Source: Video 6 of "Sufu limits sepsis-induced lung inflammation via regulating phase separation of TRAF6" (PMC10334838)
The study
The authors examine how Sufu, a Hedgehog pathway protein, relates to the signalling protein TRAF6 during inflammatory responses to bacterial lipopolysaccharide (LPS), using mice, macrophages, cell lines and purified proteins.

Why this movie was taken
It is a fluorescence recovery after photobleaching (FRAP) test of TRAF6 in living cells given extra Sufu; a companion movie shows cells given empty plasmid. The cells are HEK-Blue hTLR4 cells (HEK-293 derived, carrying human TLR4, MD-2 and CD14) stably expressing GFP-TRAF6. They were transfected with Sufu and treated with LPS for 30 min before confocal imaging. Green is GFP-TRAF6; Sufu itself is not labelled. Single panel. The white arrow marks the GFP-TRAF6 that was photobleached. Five frames were taken before the bleach and 80 after it, every 1.5 s; the printed clock runs from 0 to 126 s, so the bleach falls roughly 6 to 8 s in. Scale bar 5 µm.

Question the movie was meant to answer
How does the GFP-TRAF6 signal in the bleached spot behave over time after bleaching in Sufu-transfected cells?

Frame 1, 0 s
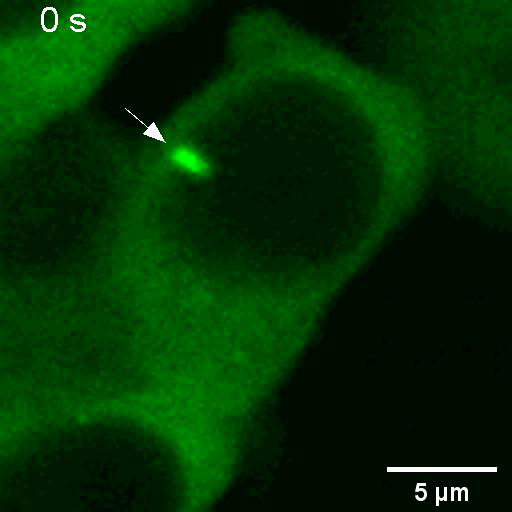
TRAF6 in this cell is split between a dilute cytoplasmic pool and one dense assembly, and FRAP will test whether molecules in the assembly exchange with that pool. TRAF6 is a ubiquitin ligase acting downstream of TLR4. From other work, LPS bound by MD-2 and TLR4, with help from CD14, recruits MyD88 and IRAK kinases. These engage TRAF6, which oligomerises and builds K63-linked ubiquitin chains that help activate TAK1 and IKK, and so NF-κB. Clustering brings many ligases together, so how tightly they are held could affect signalling.

After 30 min of LPS, and before bleaching, GFP-TRAF6 fills the cytoplasm fairly evenly and is largely excluded from the large round nucleus. The arrowed assembly, about 2 µm long and 1 µm wide, is far brighter than its surroundings and sits at the nuclear margin, overlapping the nuclear outline; one optical plane cannot show whether it indents the nucleus or lies over it. Its elongated shape does not by itself tell us whether it is liquid, gel-like or a solid aggregate.

Bleaching destroys GFP fluorescence but leaves TRAF6 in place, so any return would mainly report unbleached molecules moving in. Sufu is unlabelled, so its presence in this cell or assembly cannot be seen, and its effect requires comparison with the empty-plasmid movie.

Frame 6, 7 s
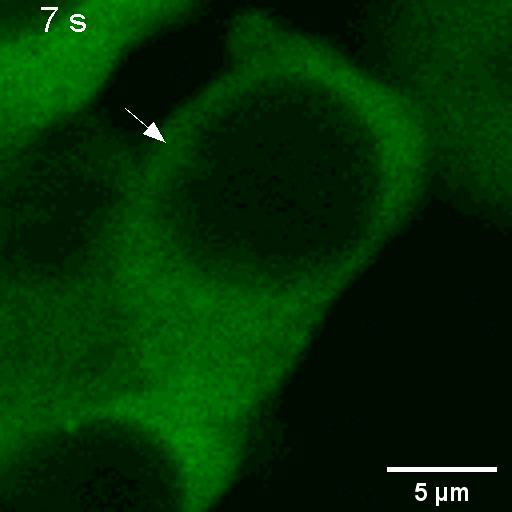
The bleach has now switched off the GFP in the TRAF6 assembly, setting the starting point for recovery. For the first 6 s the assembly kept its place, elongated shape and brightness, so TRAF6 was stably concentrated there. By 7 s its signal has dropped to about the level of the surrounding cytoplasm and nucleus. A loss this abrupt, at the arrowed target and at the expected time, fits photobleaching rather than disassembly, which would probably have spread or faded over several frames. The TRAF6 is presumably still there but dark.

The diffuse TRAF6 elsewhere in the cell is not obviously dimmer, so a fluorescent supply remains. The thin cytoplasmic rim beside the target also still carries signal, either because the bleach spared it or because soluble TRAF6 quickly diffused back in. No bright core has re-formed yet, but one early post-bleach frame cannot separate slow exchange from none.

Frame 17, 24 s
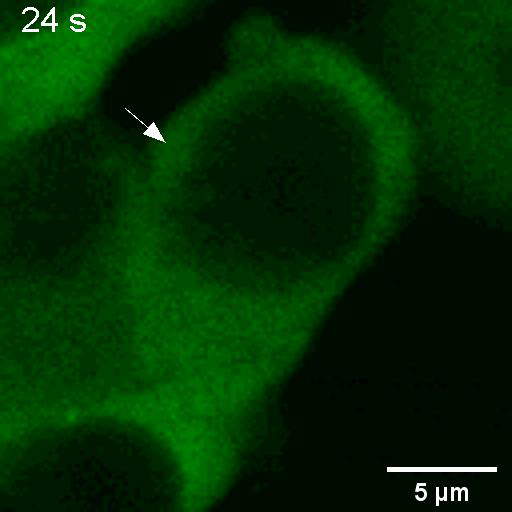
TRAF6 has not rebuilt a bright assembly at the bleached site about 17 s after the bleach, so little exchange with the cytoplasmic pool is visible so far. The cytoplasmic rim at the target was dimmed slightly by the bleach and climbs back by 24 s, but only to about the level of nearby cytoplasm. That fits soluble GFP-TRAF6 evening out around the nucleus rather than unbleached molecules concentrating in the assembly again.

A very faint TRAF6 spot does emerge just inside the nuclear outline from about 12 to 18 s, some 1.7 µm from the centre of the former assembly. It carries well under a tenth of the old assembly's brightness. It could be a dim remnant of the target that has shifted and taken up a little fluorescent TRAF6, or a separate small cluster previously lost in the glare.

Supply is probably not limiting: the rim refills within about 15 s and fluorescent TRAF6 still fills the cytoplasm. More likely, the darkened molecules leave slowly and keep binding sites occupied, or the bleach damaged the assembly.

Meanwhile the cell's far flank draws in slightly and becomes rounder, so the cell is still moving, and a small shift of the assembly out of the focal plane could also hide some recovery.

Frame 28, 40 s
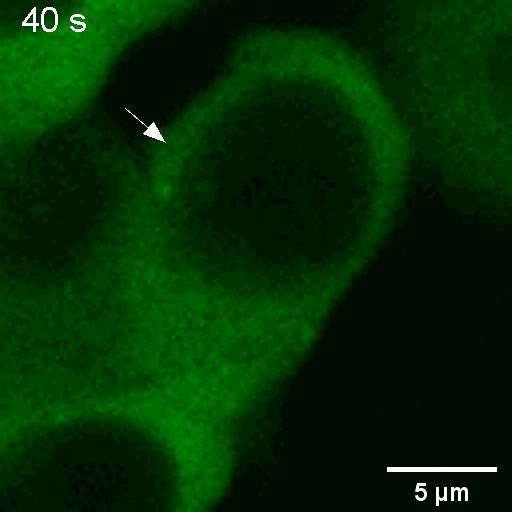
TRAF6 still has not refilled the bleached assembly, but a small TRAF6 focus has come into view at the target and moved away from it. Some 33 s after the bleach, the arrowed site remains at roughly the level of the surrounding cytoplasm, which strengthens the reading of slow exchange or a large immobile fraction.

The focus, about half a micrometre across, may begin as a weak brightening within or beside the old assembly's position at 33 to 34 s. It is clear by 36 s, about 1.6 µm from the arrow tip, and then slides along the narrow cytoplasmic rim beside the nucleus to about 2.2 µm by 40 s, at roughly 0.13 µm/s. Because it starts so close to the target, a fragment of the assembly that has regained some fluorescence is possible. Its sudden compact appearance and steady departure fit at least as well a small unbleached cluster passing through the focal plane. In either case the old assembly does not brighten along its length. The faint spot just inside the nuclear outline also stays in place without growing into a core.

The bump on the cell's upper edge merges into a broader, smoother shoulder, probably as cortical actomyosin and membrane rearrange. This continued movement makes a focal shift plausible.

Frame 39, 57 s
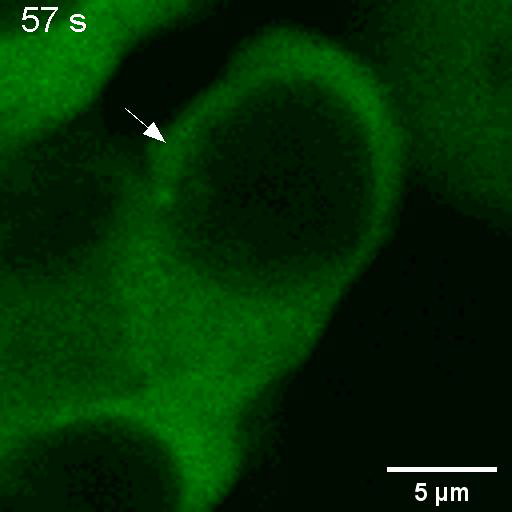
TRAF6 still does not rebuild the bleached assembly some 50 s after the bleach: the arrowed site stays close to the level of the surrounding cytoplasm. Fluorescent TRAF6 remains plentiful in the rest of the cell, so slow exchange is still the simplest reading, although bleach damage or a loss of focus is not excluded.

The small TRAF6 focus in the perinuclear rim persists, making it a real cluster rather than a passing fluctuation. It continues away from the target to about 2.9 µm from the arrow tip by 45 s, then returns to about 2.3 µm by 50 s and hovers there, dimming and brightening. An excursion of some 0.7 µm with little net displacement fits a compact particle jostling in crowded cytoplasm or weakly tethered, and moving in and out of the optical plane. It does not steadily grow or spread along the old assembly, so even if it came from the target it does not amount to recovery there.

The much fainter spot just inside the nuclear outline, about 1.5 µm from the centre of the former assembly, also persists at nearly constant brightness. Whether it is a displaced remnant of the target or a separate cluster, very little fluorescent TRAF6 has gathered in it.

The cell's upper shoulder narrows on the side facing the arrow, probably through continued cortical remodelling.

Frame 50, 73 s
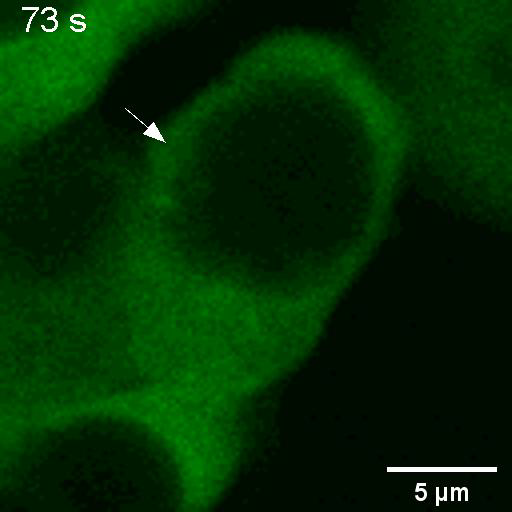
TRAF6 still does not re-form the dense assembly about 66 s after the bleach. The arrowed site stays near the level of the adjoining cytoplasm, while fluorescent TRAF6 remains abundant below the nucleus. A supply that has had over a minute to reach the site, yet leaves no bright core, further favours slow exchange or a largely immobile population over slow delivery.

The small TRAF6 focus makes another excursion along the perinuclear rim, to about 3 µm from the arrow tip at 66 to 70 s while fading almost into the cytoplasm, and is back near 2.6 µm, weakly, by 73 s. It does not grow, so it is probably a loosely confined cluster crossing the optical plane rather than the old assembly refilling. The fainter spot just inside the nuclear outline is also distinct between 60 and 66 s, then dims again, still far below the old assembly's brightness.

The cell's upper flank away from the arrow flattens into a more angular edge, and the lower nuclear margin becomes sharper and sits slightly higher on the side nearer the arrow as TRAF6-rich cytoplasm occupies the space beneath it. The nucleus has probably shifted or tilted as the cortex remodels, but a change in focus would look similar, so hidden recovery outside the plane is still possible.

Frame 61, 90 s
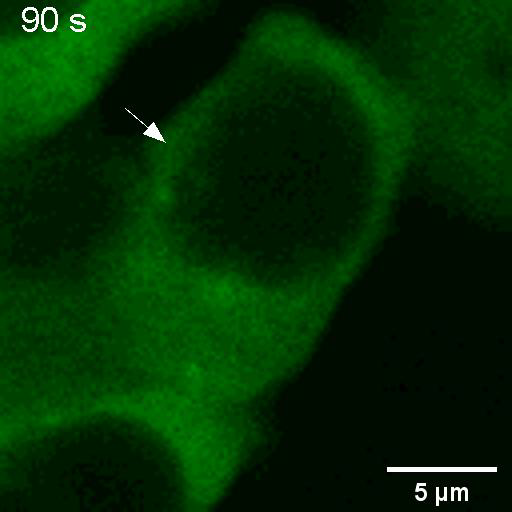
TRAF6 still has not rebuilt the dense assembly some 83 s after the bleach. The faint TRAF6 spot just inside the nuclear outline becomes its clearest at about 82 to 87 s and shifts some 0.6 µm toward the arrowed site, then softens by 90 s. It moves the same way as the nucleus, so it probably lies against the nuclear surface. It could be a remnant of the target with slight recovery or a separate cluster; it stays below the brightness of the adjoining cytoplasm and does not amount to the original dense core.

The small TRAF6 focus persists in the perinuclear rim, clear again from about 78 s and still about 2.5 µm from the arrow tip, without spreading. Another faint focus, which has come and went in the cytoplasm well below the nucleus, is clearer from about 82 to 90 s. Its distance from the target shows that small TRAF6 clusters come into view independently of the bleached assembly, probably by moving into the optical plane, although new clustering is possible.

The cell's top pushes out by about 1 µm into an angular peak, mostly after 81 s, and the nuclear outline extends the same way. Cortical remodelling probably shifts or reshapes the nucleus, so a change of plane remains a caveat.

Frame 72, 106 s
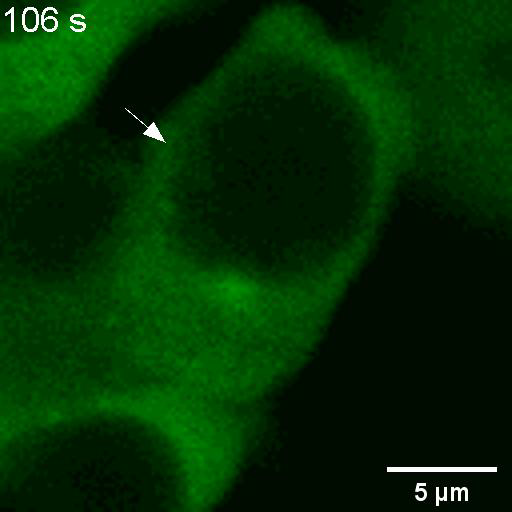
TRAF6 becomes more concentrated beneath the nucleus while the bleached assembly, about 99 s after the bleach, still has no bright core. A diffuse patch already faintly present at 90 s against the lower nuclear margin brightens to about 1.6 times the nearby cytoplasm by 98 to 100 s and then holds, with a bright centre a little over 1 µm across and a softer surround. It lies some 7.5 µm from the arrow tip, so it does not count as recovery of the target. Its soft edges and gradual appearance fit an unbleached TRAF6 accumulation coming toward the focal plane, perhaps as the nucleus shifts slightly upward. Local gathering of TRAF6, or simply thicker cytoplasm there, is also possible.

The small TRAF6 focus in the perinuclear rim steps away from the target, from about 2.4 to 3 µm from the arrow tip near 98 s, and is weak by 106 s. The fainter focus lower in the cytoplasm dims after 92 s but still comes and goes. The faint spot inside the nuclear outline also weakens. All three probably drift partly out of the plane, although dispersal is possible. Slow exchange remains the simplest reading at the target, but these changes strengthen the focus caveat.

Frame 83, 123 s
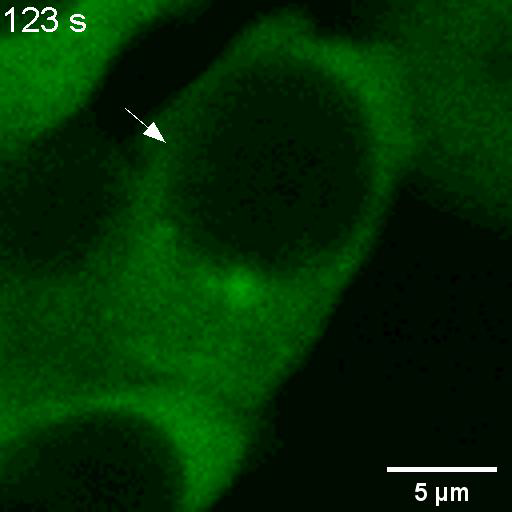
TRAF6 has still not rebuilt the bleached assembly at 123 s, about 116 s after the bleach and almost at the end of the movie. The arrowed site is no brighter than nearby cytoplasm and has dimmed along with the thinning rim, and the faint spot inside the nuclear outline has almost gone without developing into a core. Slow exchange or a largely immobile population remains the simplest reading, with bleach damage or movement out of focus not excluded.

The unbleached TRAF6 patch beneath the nucleus changes from a soft smear into a rounder body about 1 to 1.5 µm across, mostly from 117 s. It probably enters the focal plane more fully, though compaction is possible. The focus in the perinuclear rim moves on from about 3 µm to about 4 µm from the arrow tip between 106 and 114 s, nearly lost at 111 to 112 s and clearer again afterwards. It is therefore probably the same cluster, carried further from the target while the nucleus shifts the other way, although a second cluster is not excluded.

The cell's upper peak lowers and blunts late on, so cortical movement continues. This movie alone cannot attribute the poor recovery to Sufu; that needs the empty-plasmid comparison.

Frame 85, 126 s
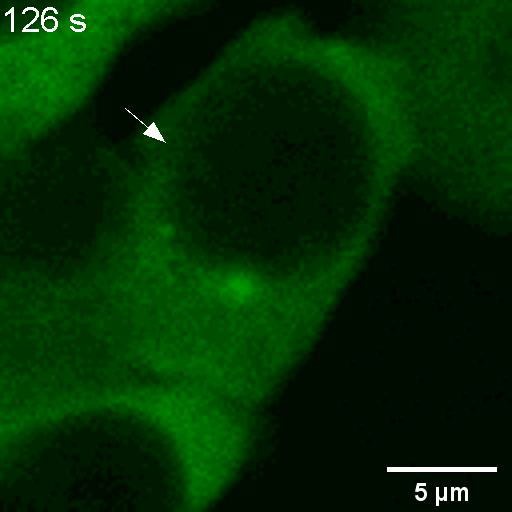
TRAF6 ends the movie without rebuilding the bleached assembly: about 119 s after the bleach, the arrowed site still matches the nearby cytoplasm and has no bright core. Nothing at the target changes over these last 3 s. Within this window, then, the assembly shows little or no visible exchange with the cytoplasmic pool, which fits tightly held TRAF6, with bleach damage and loss of focus still not excluded.

The unbleached TRAF6 body beneath the nucleus persists in the same place, so the cell can still hold TRAF6 in a local concentration. That argues against a cell-wide dissolution of TRAF6 clusters, although this body is dimmer than the original assembly was. The small focus in the perinuclear rim looks more compact at 126 s, within the flicker it has shown before, and it remains some 4 µm from the arrow tip, so it is not recovery of the target.

Whether Sufu causes this poor recovery can be judged only against the empty-plasmid cells.

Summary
TRAF6 is a ubiquitin ligase that, in other work, is engaged by IRAK kinases downstream of activated TLR4 and builds K63-linked chains that help activate NF-κB (PMC5520163). Here, 30 min after LPS, the cell holds GFP-TRAF6 as a dilute cytoplasmic pool, largely excluded from the nucleus, plus one dense assembly at the nuclear margin. That assembly is stable for the first 6 s. By 7 s bleaching has darkened it to about the level of its surroundings, probably leaving the protein in place. TRAF6 then builds no new bright core there through 126 s, although fluorescent TRAF6 remains abundant nearby. The simplest reading is that bound molecules exchange slowly or not at all.

Elsewhere the cell stays active. A small TRAF6 focus comes into view beside the target by 36 s and moves along the perinuclear rim, going back and forth and ending about 4 µm from the arrow tip. A much fainter spot persists just inside the nuclear outline from about 12 to 18 s and fades after about 95 s. A larger body beneath the nucleus brightens by about 100 s and rounds up from 117 s. The cortex and nucleus keep shifting, so focal drift may contribute to these changes.

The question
In this Sufu-transfected cell, the GFP-TRAF6 signal drops abruptly at the bleach and shows little or no visible recovery over the next 119 s. Mean signal over the old assembly falls to about a quarter of its displayed value, rises by only a few per cent of the loss by about 33 s, in step with the cytoplasmic rim, and ends lower than just after the bleach. The original signal saturates the display, so any true recovery is smaller still. The one reservation is the two small foci near the target: either might be a displaced piece of it. The inner spot holds well under a tenth of the original brightness.

In the companion empty-plasmid movie, the bleached body is visible again within a few seconds and regains most of its displayed brightness in about 25 s. Bleaching therefore does not by itself prevent exchange, and the contrast fits slower TRAF6 exchange with Sufu. In other work, TRAF6 puncta in 293T cells given a different stimulus recovered by 20 to 60% within 5 min (PMC10865109), so recovery varies. One cell per condition, with bodies of different size and shape, cannot show that Sufu is the cause; bleach damage or movement out of focus here is also not excluded.

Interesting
1. TRAF6 forms a body beneath the nucleus, about 7.5 µm from the arrow tip, which brightens by about 100 s and becomes rounder by 126 s. It could be new clustering or compaction, but entry into focus is at least as likely. I am sure it appears, unsure why. Fast z-stacks with a volume marker would separate these.

2. The original assembly is elongated, about 2 by 1 µm, and lies at the nuclear margin, whereas the later body is rounder. The two may differ in material state or attachment, perhaps to a centrosome, a membrane or p62-containing aggregates, which recruit TRAF6 in other cells (PMC5340530). This is a guess. Co-labelling these structures, with FRAP of both body types, would test it.

3. The perinuclear focus first appears close to the bleached assembly and moves off at roughly 0.13 µm/s, later making excursions of about 0.7 µm. It could be a fragment of the target, a weakly tethered signalling cluster or one on a vesicle. My confidence is good for the movement and low for its identity. Three-dimensional tracking with endosome markers, with and without nocodazole, would help.

4. The faint spot inside the nuclear outline shifts the same way as the nucleus and may be a remnant of the target resting on the nuclear surface. Its persistence is clear, its identity is not. Z-stacks with a nuclear-envelope marker, taken before and after the bleach, would settle it.

